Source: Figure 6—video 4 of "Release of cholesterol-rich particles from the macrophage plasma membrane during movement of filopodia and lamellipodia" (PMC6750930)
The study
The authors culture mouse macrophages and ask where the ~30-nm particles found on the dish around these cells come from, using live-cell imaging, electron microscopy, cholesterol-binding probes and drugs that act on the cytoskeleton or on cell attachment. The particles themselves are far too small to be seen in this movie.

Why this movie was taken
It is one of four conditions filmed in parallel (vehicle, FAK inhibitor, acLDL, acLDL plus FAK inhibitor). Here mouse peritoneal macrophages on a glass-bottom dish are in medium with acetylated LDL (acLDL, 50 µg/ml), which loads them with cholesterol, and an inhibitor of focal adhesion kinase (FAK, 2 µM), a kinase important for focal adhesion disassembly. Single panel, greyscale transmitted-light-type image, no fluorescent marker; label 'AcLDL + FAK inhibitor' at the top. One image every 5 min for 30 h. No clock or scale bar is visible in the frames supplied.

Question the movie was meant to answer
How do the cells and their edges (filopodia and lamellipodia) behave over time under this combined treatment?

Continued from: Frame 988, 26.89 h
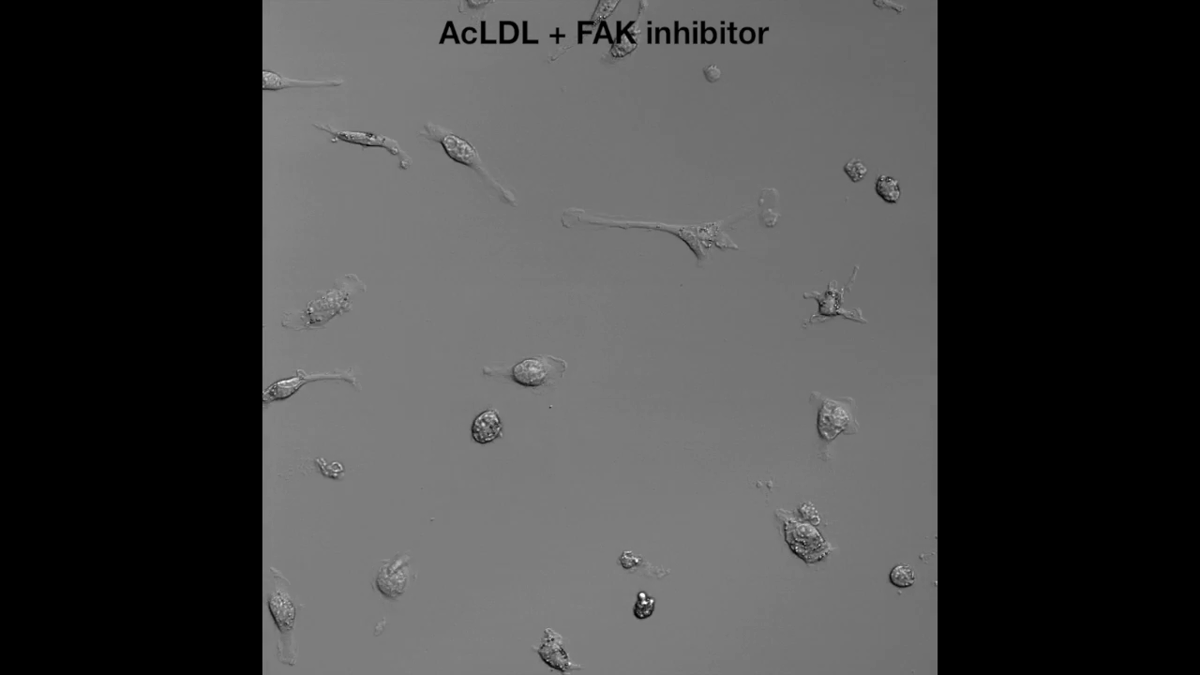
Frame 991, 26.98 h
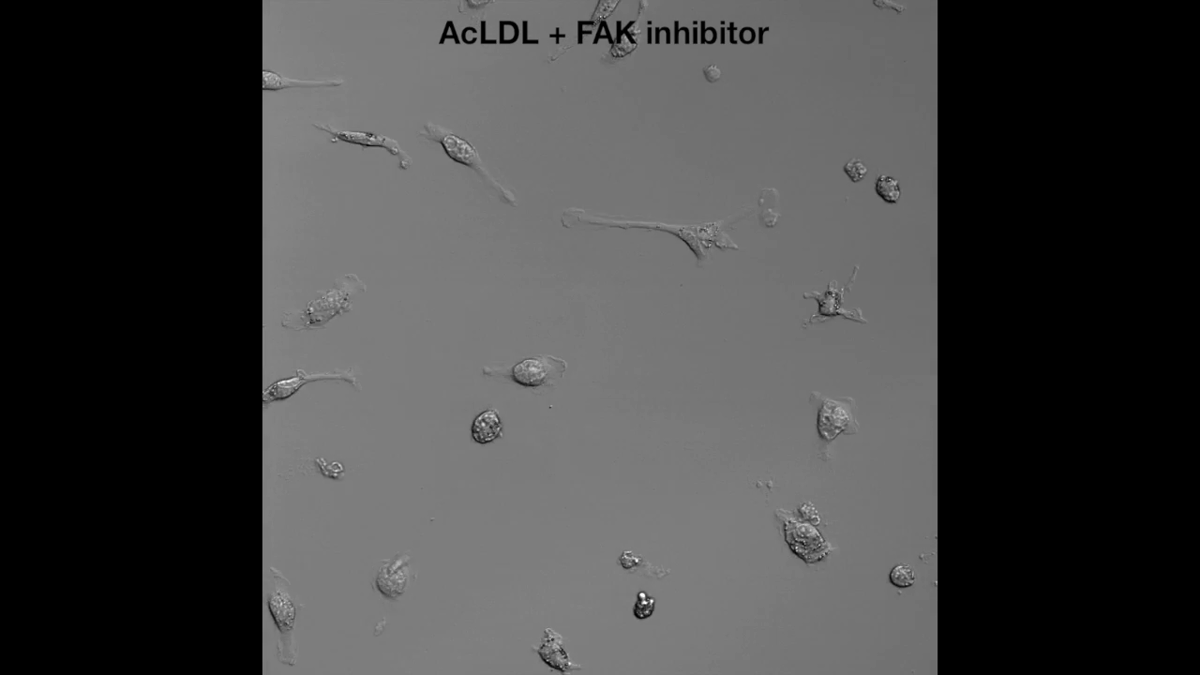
The macrophages still reshape their edges within one five-minute step at 27 h, while their bodies barely move, so neither FAK inhibition nor cholesterol loading has stopped protrusion. The upper-left spindle cell collapses the thin, looped fan at the tip of one process to a small ruffled knob as its body lengthens, and its opposite end thins to a point. The upper central cell opens a clearer ruffled lamellipodium, the flat cell near the left margin widens one edge, and the far-right cell spreads a fan from one short arm while another narrows.

The hold differs between cells. The two-armed cell changes only the outline of its terminal fan, and its arm and opposite end stay where they were, so long-lived grip and fast ruffling coexist in one field. The dying bottom cell keeps the same few bright blebs, which suggests that its blebbing has slowed.

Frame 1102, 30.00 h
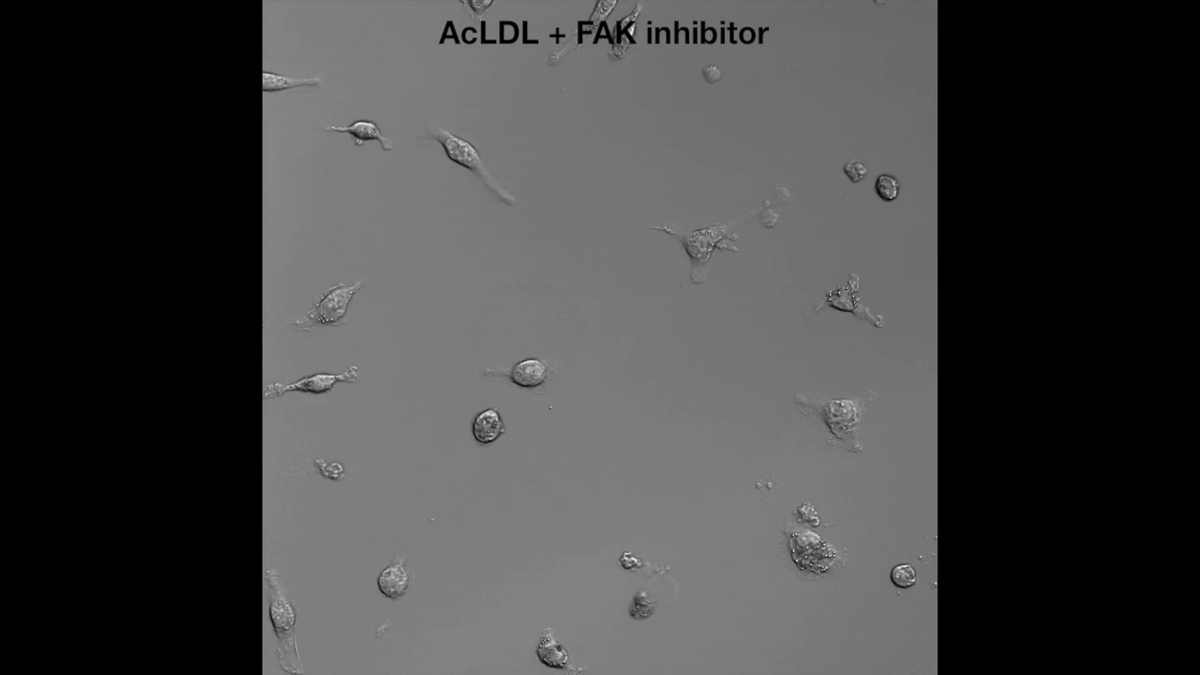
The macrophages still protrude, retract and move their bodies at 30 h in inhibitor, so neither edge activity nor detachment has failed. The two-armed cell holds its long arm until about 28.2 h; the terminal fan then narrows to a point, and the arm shortens step by step to about half its length by 29.5 h as a lobe on the opposite flank of the body lengthens. Weakening grip at the tip probably let myosin tension pull it in, while the thin link to the fan beside the small round cell becomes hard to follow.

The spindle cell at the left margin slides into its long process by 29.0 h, and its thinned rear sprouts a ruffled end by 30 h. The flat cell above extends first one end, then the other, gaining little ground.

The blebbed bottom cell abruptly loses its refractility between 28.15 and 28.3 h as a large, thin-walled bubble balloons beside it, which suggests membrane rupture after apoptosis. The large lower-right cell stays fringed but more compact.

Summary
These macrophages crawl by coupling probably branched-actin protrusion, substrate adhesion and myosin-driven contraction. FAK normally speeds adhesion turnover, but its inhibition did not stop the cycle. Lamellipodia opened and collapsed within single five-minute steps, at 2.2 h and still at 27 h, and long rears released between 6.9 and 7.2 h. Cells often held a process for hours, then slid their bodies into it: the upper-left spindle cell at 5.8–6.4 h, the cell near the label at about 15.3–16 h. Competing fronts also stalled cells, as in the two-armed cell after 17.2 h, whose long arm lost about half its length between 28.2 and 29.5 h.

Responses differed widely. The two central cells kept their positions for 30 h while their processes and fringes shrank. The large lower-right cell rounded, then respread after 23.4 h. Several cells blebbed and apparently died, from about 1.5 h to 26.9 h, for unknown reasons. Vesicle-rich bodies and dark granules fit endocytosis and storage, but cannot show cholesterol loading.

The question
Under acLDL plus FAK inhibitor, edges stay dynamic to 30 h, but much of the protrusion is not converted into travel. Lamellipodia form, switch ends and collapse, and long processes persist for hours before release. Compared with the parallel movies, the cells rework their ground less than acLDL-loaded cells without inhibitor: of the area covered by cells, a median of 28% is vacated three hours later here, against 52% with acLDL alone, 18% with vehicle and 14% with inhibitor alone. Here the figure falls from about 38% in the first 10 h to 25% afterwards, while acLDL alone stays near 51%. So the inhibitor probably slows cholesterol-loaded macrophages without freezing them. This is one field per condition, and dead remnants lower the figures, so it is a description and not a test. Elsewhere, macrophages lacking FAK turn adhesions over poorly and cannot form stable lamellipodia (PMC4886679), which fits the repeated collapse seen here. Fine spikes could be filopodia or retraction fibres, and five-minute sampling misses fast filopodial dynamics. Nothing here shows particle release.

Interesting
1. One spindle macrophage, below the label's left end, keeps both ends near the same sites from about 5 to 30 h while its body shifts little. A spindle cell in the vehicle movie does the same from about 3 h onward, so such balanced tension does not need FAK inhibition. The persistence is clear; whether the inhibitor makes it commoner is open. Imaging paxillin with traction force, with and without inhibitor, would test it.

2. The knobbly remnant beside the large lower-right macrophage remains from about 8 to 30 h, and the cell that blebbed at 1.5 h also persists, even though a neighbour's arm touched it from about 18.4 to 20.3 h. FAK is recruited to integrin β5 during uptake of apoptotic cells elsewhere (PMC7203660). However, a dead remnant beside a live cell also persists in the vehicle movie, from about 6 to 30 h, so an inhibitor effect on clearance has little support here. Feeding labelled apoptotic cells across the four conditions would test it.

3. Retracting and dying cells leave beaded strands and faint material: at far left by 9.89 h, and where the small lower-middle cell's process lay when it blebbed at 22.5 h, both still visible at 30.00 h. Strongly adherent membrane may tear off. Confidence is high that the residue stays, low that tearing makes it. Membrane dye followed by electron microscopy of the same sites could distinguish tearing from death debris.

